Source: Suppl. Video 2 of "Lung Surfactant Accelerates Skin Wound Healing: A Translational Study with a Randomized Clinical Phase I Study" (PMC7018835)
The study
The authors apply Alveofact (Alv), a commercial bovine lung surfactant made mostly of phospholipids with surfactant proteins SP-B and SP-C, to cultured human skin cells, mouse skin wounds and small blister wounds in volunteers, and test what it does to wound repair.

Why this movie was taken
It is one of three scratch tests on primary human keratinocytes (from foreskin): untreated (video 1), 0.01 mg/mL Alv (video 2, this one) and 0.1 mg/mL Alv (video 3). A confluent layer was scratched with a 200 µL pipette tip, leaving a cell-free gap. Single panel, phase contrast, no fluorescent markers, at 37 °C and 5% CO2. Images were taken every 2 min and tests are said to run over 24 h; the file's frame count does not clearly match this, so the exact time per frame is uncertain. No clock or scale bar is seen in the first and last frames. The authors note that migratory behaviour varied between donors.

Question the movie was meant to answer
How do keratinocytes at the scratch edges behave with 0.01 mg/mL surfactant, and how does the gap area change over time?

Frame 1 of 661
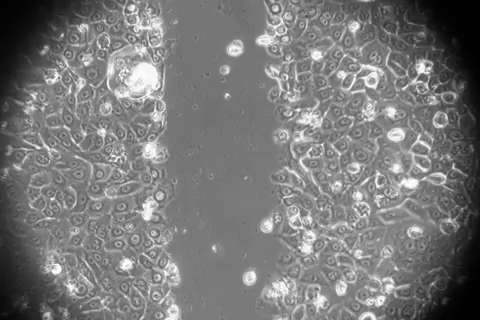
Two sheets of primary human keratinocytes face each other across a fresh, cell-free wound, and the system is close to its starting state: injured, but barely advanced into the gap. The cells form a cobblestone epithelium, each flat and polygonal with a clear nucleus and nucleoli, pressed against its neighbours. In such sheets, desmosomes and cadherin junctions hold cells together while integrins grip the substrate. Known from other work, scratching removes neighbours on one side and releases ATP and growth factors; edge cells then polarise, extend Rac- and Arp2/3-driven lamellipodia, and pull followers through their junctions, with EGFR signalling sustaining the movement.

Here both margins are still fairly straight, and several edge cells are rounded and phase-bright, probably damaged or retracted by the tip. A few edge cells already show thin, flat skirts toward the gap, perhaps early lamellae. Rounded cells in the gap are probably dislodged and loosely attached. Bright cells on the sheets could be dying, dividing or differentiating, and the large domed body near one edge may be a differentiated cell or a cell aggregate.

The test is whether, with 0.01 mg/mL surfactant present, these edges advance and how fast; any surfactant effect needs the untreated movie for comparison.

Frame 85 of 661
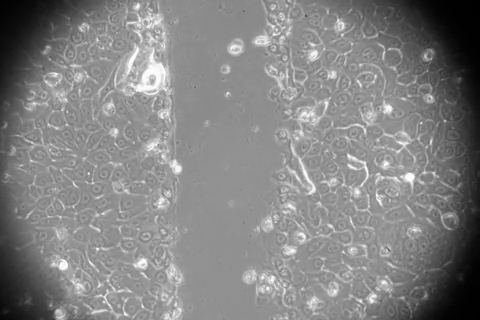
The wounded keratinocytes are mostly spreading and organising their edges, with little net closure yet. Between cells, bright borders sharpen briefly early on, most strongly in the right-hand sheet, and then fade as many cells look flatter. This fits a short contraction followed by respreading on integrin adhesions, though focus or illumination may add to the fading.

The left margin later gains a thin, almost continuous fringe ahead of its cell bodies, smoothing the ragged edge. Neighbours are probably extending lamellae together, although a tip-made groove could help keep the front straight. The opposite margin stays uneven and barely advances, perhaps hindered by damaged cells still lodged there. The elongated bright ridge behind it may be a lifted fold or junction under tension, and the domed body has become creased and drawn out.

Three rounded bodies in the upper gap hold position without spreading, so they are better anchored than I first suggested. This slow start alone cannot show a surfactant effect.

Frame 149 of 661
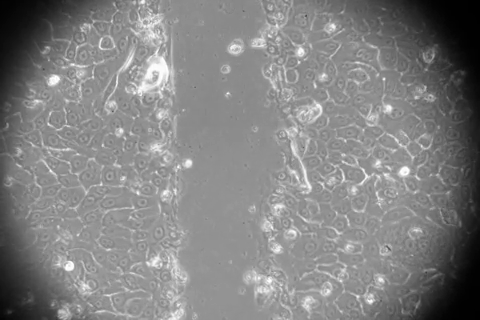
The wound has narrowed only slightly, mostly in its lower third, while the keratinocytes behind its edges keep remodelling. In the left sheet, many cells several rows back become more clearly outlined, and some in the lower half lengthen toward the gap. This could be polarisation and tension passing through cadherin junctions and the actomyosin linked to them, before the upper front itself moves. The border fading I described earlier was therefore not a lasting respreading; contraction probably fluctuates.

At the left front, the thin straight line hardly moves, which now favours a tip-made groove over a shared lamella. Lower down, irregular cell material builds up just beyond it. Opposite, the lower right margin sends thin, flat extensions forward from among its rounded cells, so both sides contribute to the small loss of about a tenth of the open area.

Behind the margins, the domed body compacts, the long ridge narrows and a pointed cluster rounds up, consistent with folded or damaged material contracting. One bright round cell shifts off the left edge early, then stays put without spreading, perhaps tethered. Other bodies appear only briefly in the gap, so they are probably drifting detached cells, not migrants.

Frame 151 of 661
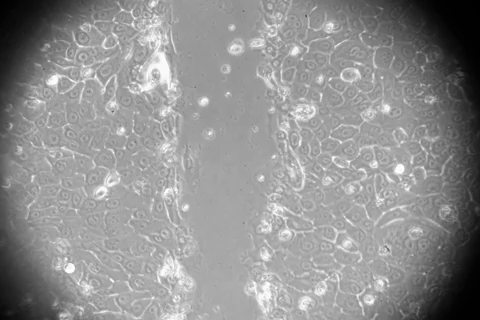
The left sheet has now begun to migrate into the wound. Flat cells with thin skirts, and at least one with a visible outline, lie beyond the earlier straight front, which has lost its continuity. That front was therefore no lasting barrier, and the bending of what remains weakens my groove explanation. The right margin gains only small protrusions, mainly lower down, so early closure is uneven. Probably Rac-driven lamellae are forming new integrin adhesions while junctions pull followers along.

The anchored bodies in the upper gap have not moved, so this is real advance in the same field. Yet so many cells changed shape within two frames that recording was probably interrupted; no speed can be read across this step.

Several rows back on the left, two bright, rounded cells sit together, probably new daughters of a division. The long left ridge has largely gone and its counterpart has bowed into a loop, suggesting redistributed tension. New round bodies in the gap are probably detached cells that settled.

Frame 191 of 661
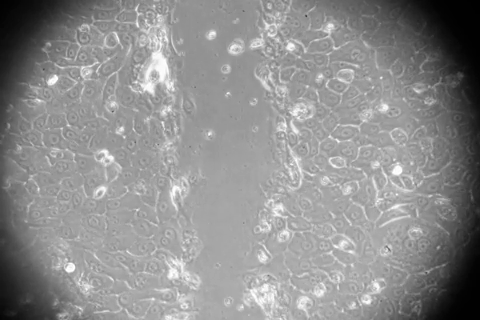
Keratinocytes behind the wound are dividing while the margins make only patchy advances. Several rows back on the left, a flat cell rounds up into a bright ring, stays round, then pinches into a lobed body. This sequence fits mitotic rounding and cytokinesis, although the irregular final shape leaves blebbing or cell death possible. Next to it, one of the two bright cells I took for daughters has flattened while the other stays round, so the pair may be respreading unevenly.

At the left front, a flat cell already beyond the edge shifts mainly along the margin rather than across the wound, and another spreads higher up. The right margin adds only a modest thin extension midway. Protrusion is therefore active but poorly directed, probably because adhesion to neighbours still restrains these cells; my earlier "begun to migrate" should not imply steady closure. Several of the round bodies I thought had settled in the gap have gone, so they were at most loosely attached.

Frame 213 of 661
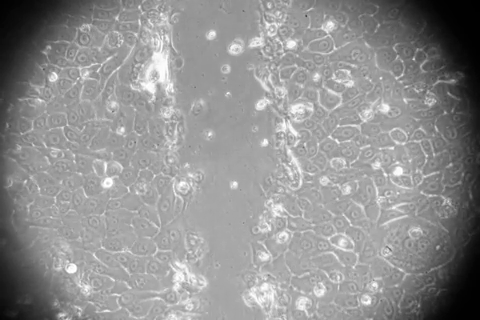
The left front is now releasing a single cell while the sheet behind it still advances little. The flat keratinocyte that lay against the upper part of this margin moves out late in the interval and ends up apart in the wound, having probably weakened its cadherin contacts enough for its own lamella to carry it. That is more directed than the drift along the margin I described earlier.

Midway down the same edge, the bright elongated ridge draws together into a round body with thin strands trailing behind. This suggests actomyosin contraction of a poorly attached cell or fold, still tethered to its substrate or neighbours. Adjacent cells have sharper, stretched borders, perhaps because they are being pulled.

Several rows back, the lobed body flattens into two cells meeting at a straight border, which supports division over death. The bright cell below rounds fully and stays round, so it may be mitotic or dying rather than a respreading daughter.

The right margin barely moves; the new round bodies in the gap are mostly transient, so they are probably drifting.

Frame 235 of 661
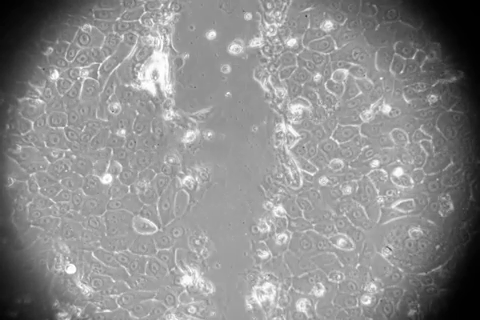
The left sheet is now pushing forward midway along its edge, and the advancing cells seem to carry damaged material ahead of them. A strip of irregular cell remnants first loosens and buckles, then moves into the gap and gathers into a bright clump beside an anchored round body. Flat, nucleated cells now lie where the strip had been, so followers were probably crawling underneath or behind it; contraction of the strip itself could also have pulled it clear.

The released cell stretches into a spindle pointing across the wound, but its body barely travels. It is polarised, yet probably held by rear adhesions or lingering contact with the margin. My "released" was therefore premature.

Lower down, the strands behind the bright body now frame a growing oval that holds no nucleus and looks as smooth as the bare wound. It is therefore more likely an opening in the edge than a cell: the bright body is probably drawing away from the margin while cell material still ties it to neighbours below. At the lowest part of the left edge, cells and bright material creep inward, so that end keeps narrowing. Another cell farther back becomes lens-shaped and bright-edged, perhaps contracting or entering mitosis. The right margin remodels its ridge but hardly advances, so closure remains patchy and mostly one-sided.

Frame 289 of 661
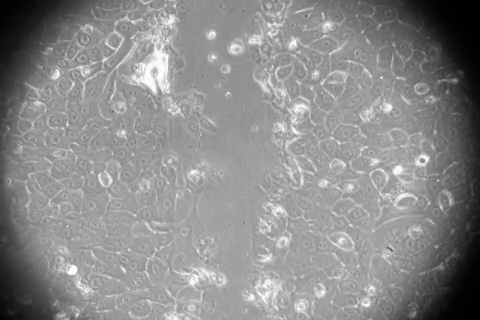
The left sheet keeps advancing at its middle and lowest edge, partly as spreading cells rather than pushed debris, but it is also opening up just behind its front. The bright clump I called damaged material opens early, merges visually with the spindle cell and flattens; by the end, nucleated cells and a pointed process lie there. At least some of it was therefore probably living, folded cells regaining integrin adhesion, although followers may have crawled beneath.

Lower down, the smooth oval opening widens and a smaller one forms above it. They separate the margin from a thin, curved band of cell material that still joins the bright body in the wound to a nucleated cell below. The band is probably being stretched between cells pulling in different directions, rather than leading the sheet as a free lamella. Bright material at the lowest edge shifts inward with the front.

Behind the front, the lens-shaped cell rounds, pinches and flattens into two cells, confirming mitosis. The persistently round cell above widens late into a polygonal outline, so respreading is now likelier than death. Several cells deep in the right sheet become ring- or lens-like, perhaps rounding for division or contracting. The right margin remains nearly stationary, so closure is still largely one-sided.

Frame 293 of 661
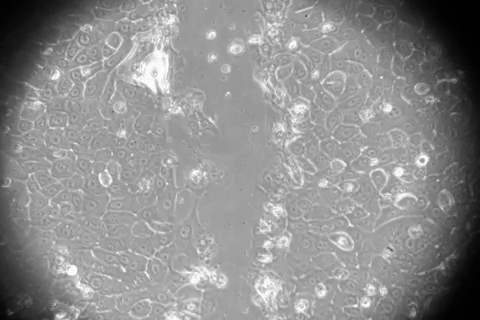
The keratinocytes are remodelling within the sheets rather than closing the wound: neither margin clearly advances, and on the lower left front the curved band beside the oval opening stays stretched in place. The pointed process above it also stays extended without carrying its cell across, so protrusion is not yet being converted into net movement, probably because neighbours and rear adhesions still restrain the cells.

In the right sheet, an arched cell outline widens and rounds while the bright bar across it shortens. This fits a cell border or fold relaxing as tension shifts through cadherin junctions. On the upper left, a boxy cell becomes a larger oval, perhaps by a similar release. The lens- and ring-shaped cells deep in the right sheet show no division, leaving mitosis unproven. At the lower right margin, bright bodies regroup and the large cluster draws tighter, probably contraction of poorly attached cells.

Borders also sharpen in places, but contrast changes at the same step, so I would not infer sheet-wide contraction.

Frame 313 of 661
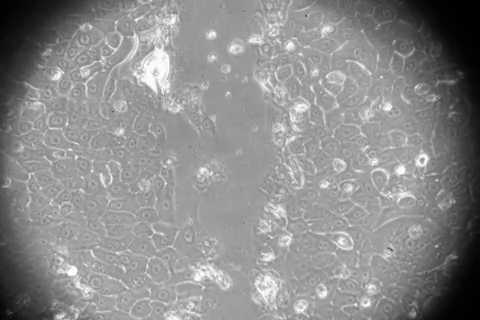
The left front is coming apart from the bright body it had been carrying into the wound. The oval opening holds for most of the interval, then merges late with the smaller opening above as the rim between them disappears, leaving a continuous smooth strip along the sheet margin. Only a narrowing band now links the bright body, an anchored clump, to the nucleated cell lower down, which ends up narrower with a pointed end. Actomyosin pull from the clump and from the sheet probably stretched a thin lamella until it parted where integrin adhesion was weak; a remaining film too thin for phase contrast to outline cannot be excluded. The straight line along the sheet side of the opening stays in place, so a tip-made groove is again plausible.

Inside the sheets, tension is still shifting. The arched right-hand cell tightens into a small bright oval, so the widening I read as relaxation was temporary. The upper-left oval becomes polygonal beside a brightened, drawn-out border, probably through changing junctional pull. The lens-shaped left cell opens and dims, consistent with respreading, without visible division. The right margin stays nearly stationary.

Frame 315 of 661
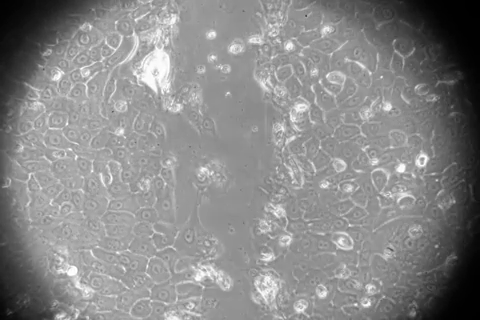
Over these two frames, the wound does not measurably close, and most cells in the left sheet keep their shapes, neighbours and nuclear positions. Lighting changes across that sheet, so its altered brightness is not a cell response.

The clearest structure is at the left front. The narrow cell on the lower margin is still joined to the anchored clump, now by a long, thin strand that flares where it meets each end, with the curved rim forming its outer side. That shape fits a tether under tension between two contracting cell groups rather than a free process exploring the wound, and it shows that the link has thinned but not yet broken. Above the anchored clump, the flat cell ahead of the margin looks broader around its nucleus, probably from local spreading, without clear forward travel.

In the right sheet, a few curved borders shift or sharpen, consistent with small changes in junctional tension, but the margin stays put. One round body newly seen beside the anchored group in the upper gap is probably a drifting detached cell.

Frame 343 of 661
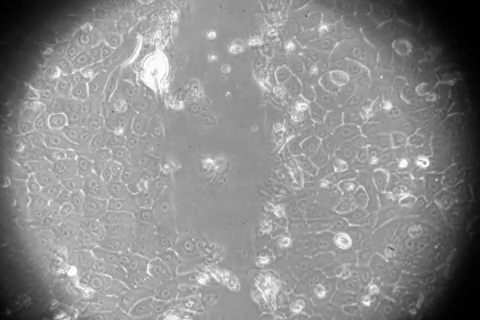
The last link between the left sheet and the anchored clump snaps, and the lower left front loses its ground. Early in the interval the strand thins, then breaks near its middle within two frames (between 319 and 321). The lower stump recoils into the nucleated cell over the next few frames, while short strands stay beneath the clump, perhaps retraction fibres. Such fast recoil means the strand was under tension, probably because actomyosin pull at both ends exceeded what the thinning link could bear. The cell below becomes rounder and settles slightly back, the clump compacts, and the gap at this level returns to about its starting width.

The lowest part of the left edge does the opposite: its bright material keeps extending, leaving only a narrow gap to the cluster opposite. Closure and reopening are therefore happening side by side. The straight margin line fades, and late on, the flat cell below the upper debris loses its drawn-out shape.

In the right sheet, an upper cell rounds into a ring as its branching border disappears, and the lens-shaped cell becomes rounder and thicker-rimmed. Both could be entering mitosis, but neither divides. The right margin still barely moves.

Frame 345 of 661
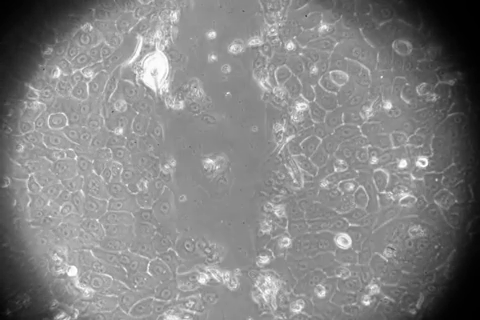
The keratinocytes make small changes in shape and contact across both sheets in this brief interval, and the wound does not measurably close. In the right sheet, a C-shaped cell near the outer side draws into a more complete ring, while lower down an arched border fades around a bright cell and a lens-shaped cell beside it dims. Local tension is probably rising in some cells and relaxing in others; a slight focus change, which also sharpens many nuclei, could explain some of the fading. The rounder, thick-rimmed cells persist without dividing, so mitosis remains unproven.

On the left, the anchored clump loosens, with faint curved outlines beneath it, so the compaction I described may already be partly reversing through respreading. A margin cell below is also more broadly outlined, perhaps re-extending after the retraction, but gains little ground. A new round body nearby is probably a detached cell. The right margin remains stationary, so shape change is still not becoming directed migration.

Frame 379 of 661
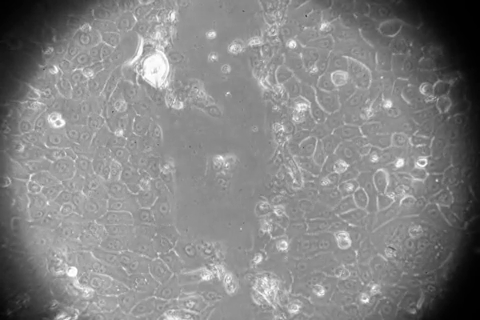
Keratinocytes are dividing in both sheets, well behind the wound edges, while most of the gap stays open. In the left sheet, the broad ring-shaped cell several rows back contracts into a small, thick bright ring, then pinches into bright lobes late in the interval. In the right sheet, the thick-rimmed cell I had left unproven splits earlier into two rounded bodies, which then begin to dim and flatten. Rounding followed by pinching fits mitotic cortical tension and cytokinesis, and the dimming probably reflects daughters respreading. Not every ring-like cell divides: the upper right-hand ring disappears without visible cleavage and a broader oval outline lies above it.

At the left front, the flat cell below the upper debris draws out again toward the gap, reversing its earlier loss of shape. The anchored clump shifts slightly inward and gains faint outlines beside and below it, supporting partial respreading. Midway, the straight margin line reappears without any advance, so a tip-made groove remains possible. Only at the lowest end does the wound keep closing: the left edge almost reaches the cluster opposite, which spreads a thin skirt toward it. Division is adding cells, but the frames do not show that it drives this.

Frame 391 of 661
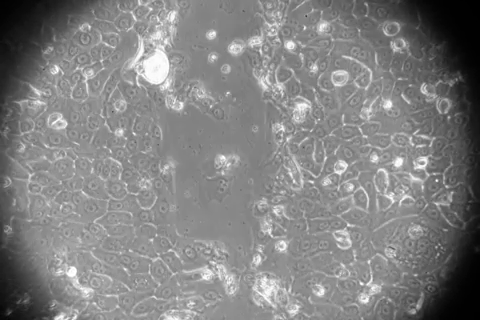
Keratinocytes keep dividing behind the wound edges, and the gap itself does not measurably close. In the left sheet, the pinched bright cell becomes two dimmer daughters pressed along a diagonal border, which confirms the division. The pair lower in the right sheet keeps a similar slanted border and bright rims, so those daughters respread slowly, probably as cortical tension falls and integrin adhesions re-form.

In the upper right sheet, a flat cell gains a bright outline midway through the interval and then draws into a small, thick-rimmed ring. The broad oval above it also rounds late. Both could be entering mitosis, but neither has cleaved.

Within the gap, the anchored clump stays put while a flat, irregular cell with visible nuclear detail becomes clearer beneath it, supporting living, respreading cells there. Many borders and nuclei sharpen together at the last step, so a focus change probably exaggerates this; I would not read it as sheet-wide contraction. The right margin remains stationary.

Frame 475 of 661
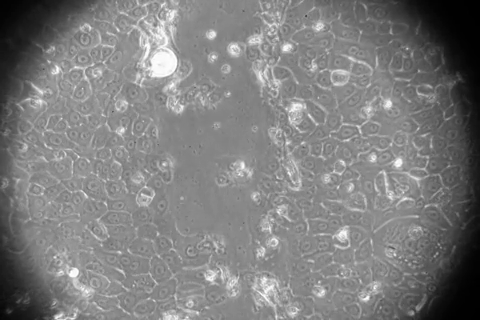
Division is still adding keratinocytes behind the margins, while protrusions into the wound keep forming and failing. A few cells behind the left edge, a polygonal cell rounds, shrinks to a thick-rimmed ring, then reappears as two cells sharing a border. In the upper right sheet, both cells I had left open prove mitotic: the oval tightens into a ring and cleaves first, the small ring below it cleaves soon after, and both sets of daughters flatten. The left sheet's older daughters also blend into the layer as cortical tension falls.

Lower in the right sheet, the paired cells instead become one bright, angular body beside an outlined cell, so my slow-respreading reading is doubtful; one daughter may be detaching or dying.

At the left front, the flat cell below the upper debris first extends a thin lamella, then withdraws against the debris, probably because adhesions fail to mature. A curved lamella emerges beside the rounding domed body. The anchored clump shifts toward the right margin while the nucleated cell beneath swings to its side, so this freed group is motile. At the lowest end, thin cell material from the two sides now touches or nearly touches, while the wound above stays open and its total area hardly changes.

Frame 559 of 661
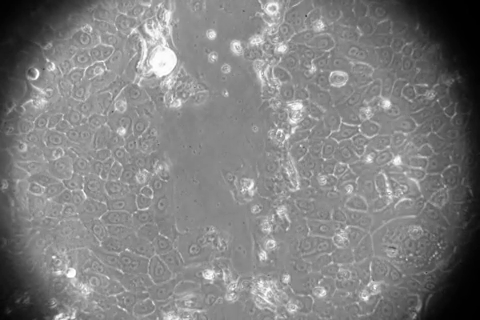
The flat keratinocytes below the upper debris are gathering back toward the domed body, so the wound reopens there. Their spiky, outstretched front shortens stepwise, while the curved lamella beside the domed body loses its separate outline. Actomyosin contraction is probably overcoming immature adhesions, although the compact group ends with a smooth, thin fan, so protrusion has not stopped.

The anchored clump is moving away from the left sheet, edging toward the right margin and down along the wound. Its nucleated partner stays alongside and draws out pointed processes, which suggests these cells pull on each other and the substrate; which one leads is unclear.

At the lowest end, the left cells and the bright cluster opposite stay in contact or nearly so, with little open space between them. This contact persists while the upper protrusions fail, perhaps because cells anchored on both sides can hold each other through new junctions.

Behind the left edge, the freshly divided cells settle into two polygonal neighbours, their bright rims fading as they respread. In the lower right sheet, a bright angular body compacts and then abruptly dims into a granular cluster, consistent with respreading or death. The thick-rimmed upper right cell persists without cleaving. Elsewhere the right margin makes only small protrusions.

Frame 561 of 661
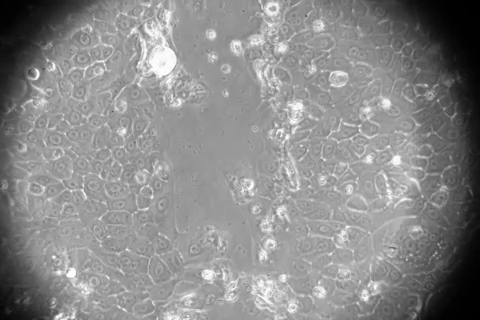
The wound does not measurably close, and most keratinocytes keep their neighbours and positions; the right sheet looks different mainly because the lighting changes at this step. Its border angles and nuclei match closely before and after, so I would not read the sharper outlines as a shared contraction or a large gap in recording. The granular cluster I thought might be respreading or dying looks brighter but keeps its place, and its fate stays open.

Deep in this sheet lies a very large, flat cell, with a granular centre, apparently more than one nucleus and bright vesicle-like dots along one side. It is probably a differentiated or multinucleate keratinocyte: in human epidermis, a mitosis block linked to differentiation can leave cells replicating DNA without dividing [PMC3004957]. Overlapping cells could look similar. Its arched border holds, and a small bright fleck at its lower edge may be drifting material rather than a fold.

At the left front, the group below the domed body keeps its compact shape, with its thin fan fainter, so protrusion there is at best weak. The thick-rimmed upper right cell still has not cleaved.

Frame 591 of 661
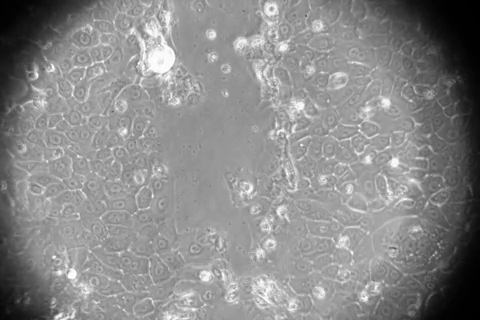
The keratinocytes keep redistributing tension within the sheets, and the wound does not measurably close. The thick-rimmed upper right cell tilts into a thinner oval without cleaving. It still shows what looks like a nucleus inside its rim and has stayed raised far longer than the cells seen dividing here, so mitosis is now unlikely; it is more probably a domed, perhaps differentiating cell lying on or partly within its neighbours.

Lower in the right sheet, the domed cell gains faint extra outlines above it and ends broader and more open, as if its raised edge were flattening. The granular cluster nearby instead draws into a compact, angular body, which favours contraction or death over stable respreading. The very large cell keeps its arched border.

Across the wound, the group below the domed body pulls its outer edge in again, so actomyosin still outweighs new adhesion there. The anchored clump and its partner have paused after their earlier drift. One round cell settles against the upper right margin, probably carried or pulled by neighbours rather than migrating, since it shows no lamella.

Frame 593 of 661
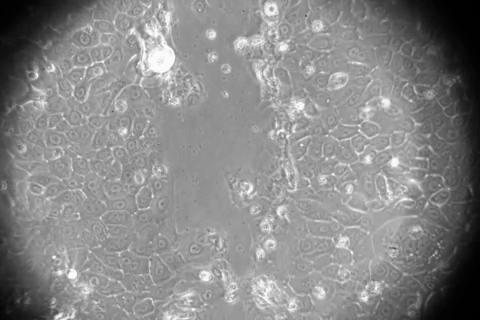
Neither sheet visibly changes over these two frames, and the wound stays the same width. In the left sheet, the keratinocytes keep their neighbours, border angles and nuclear positions, and slight differences in border contrast come without any change of shape, so they are probably lighting or focus. The thin oval upper right cell, the group below the domed body and the anchored clump with its partner also hold still.

This stillness indicates that junctional rearrangement and lamellar turnover here are too slow to show over so short a step. It also supports reading the abrupt rearrangement between frames 149 and 151 as a break in recording rather than a burst of activity; the other two-frame steps with altered contrast look more like lighting or focus changes. The pause in the anchored clump continues, but two frames cannot show whether its adhesions have stabilised.

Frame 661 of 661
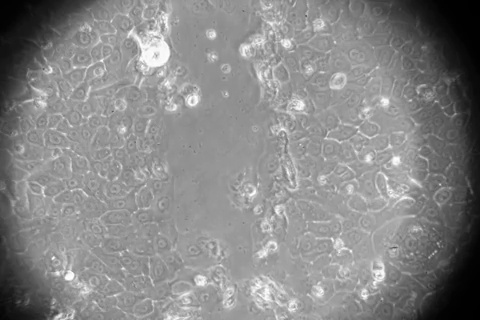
The wound is still open over most of its length at the last frame, though its lowest end is nearly bridged, with cells of the left edge in contact with, or just short of, the bright cluster opposite. The group below the domed body ends by contracting: its outermost nucleated cell spreads low and flat, then rounds abruptly into a thick-rimmed bright cell as its flat edge disappears. This could be mitotic rounding or detachment before death; no cleavage is seen. A nucleated cell becomes clear beside the domed body, perhaps uncovered as the group drew apart.

In the lower right sheet, a cell thickens its outline, rounds into a bright ring and ends as two stacked bodies, consistent with cytokinesis. The upper oval becomes rounder but still does not cleave, so a raised, non-dividing cell remains the likelier reading. Midway along the right margin, a faint curved rim with a nucleus behind it probably marks a late lamella, a modest advance.

With 0.01 mg/mL surfactant, cells here stay motile and divide, but most advances are local and often reversed. The open area ends roughly a third below its starting value. Whether surfactant helps or hinders needs matched controls and more donors.

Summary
Keratinocytes close a scratch by extending lamellae, gripping the substrate through integrins and pulling followers through cadherin junctions and desmosomes. Here contraction often undid that advance. At a nominal 2 min per frame the movie spans about 22 h, plus one clear recording break between frames 149 and 151, where the cells changed about as much as in 60 to 120 ordinary frames; that would fit the stated 24 h or slightly more.

The sheets mainly remodelled until 149, with slight narrowing in the lower third. By 151 flat left-sheet cells had entered the wound, and the left front pushed on to about 261. Behind it, openings grew between the margin and a bright clump in the wound (213–303) until one strand remained; it snapped between 319 and 321 and recoiled by 327. The gap there then returned to about its starting width, and the cells below the domed body drew back later (475–661). The lowest end kept narrowing, and from about 391 the two sides touched or nearly touched. Behind the margins, cells rounded, cleaved and respread throughout (for example 191–213, 235–265, 343–379, 391–475, 611–661).

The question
With 0.01 mg/mL surfactant, edge keratinocytes stay motile, mostly on the left, in patches and reversibly; the right margin advances little. Open area fell by roughly 35–40% by about frame 261 and then stopped falling overall, ending about 30–40% below the start; contrast changes make this approximate. The lowest end nearly closed, while the middle ended as wide as it began. In the untreated video the gap narrows more evenly and loses about 50–70% of its area, so these examples give no sign that the low dose sped closure. The 0.1 mg/mL video starts with a narrower scratch and loses about 40%, but its last two dozen frames repeat an earlier stretch. With one field each and variable donors, help or harm cannot be judged.

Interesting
1. A stretched strand tied the left sheet to the clump and then snapped (303, 319, 321, 327), after which this front did not recover. Uneven adhesion, perhaps from patchy matrix or a surfactant film, may let some cells run ahead until tension tears the link. I am confident of the break and recoil, not the cause. Test: image E-cadherin, paxillin and deposited laminin-332, with and without Alveofact, and inhibit myosin gently.

2. Once freed, the clump and a nucleated partner crossed much of the remaining wound toward the right margin (319, 475, 661). Small groups may migrate better without neighbours, or contraction may drag them. I am sure they moved, unsure which cell led. Test: label nuclei and membranes, track pairs and measure traction.

3. A very large, granular, apparently multinucleate cell persists deep in the right sheet (clear by 213), later with vesicle-like dots (475, 661). It could be differentiated and polyploid, as human keratinocytes can become when mitosis is blocked [PMC3004957], or several overlapping cells; I am moderately sure it is one cell. Test: stain membrane, DNA, involucrin and neutral lipid, and compare doses.

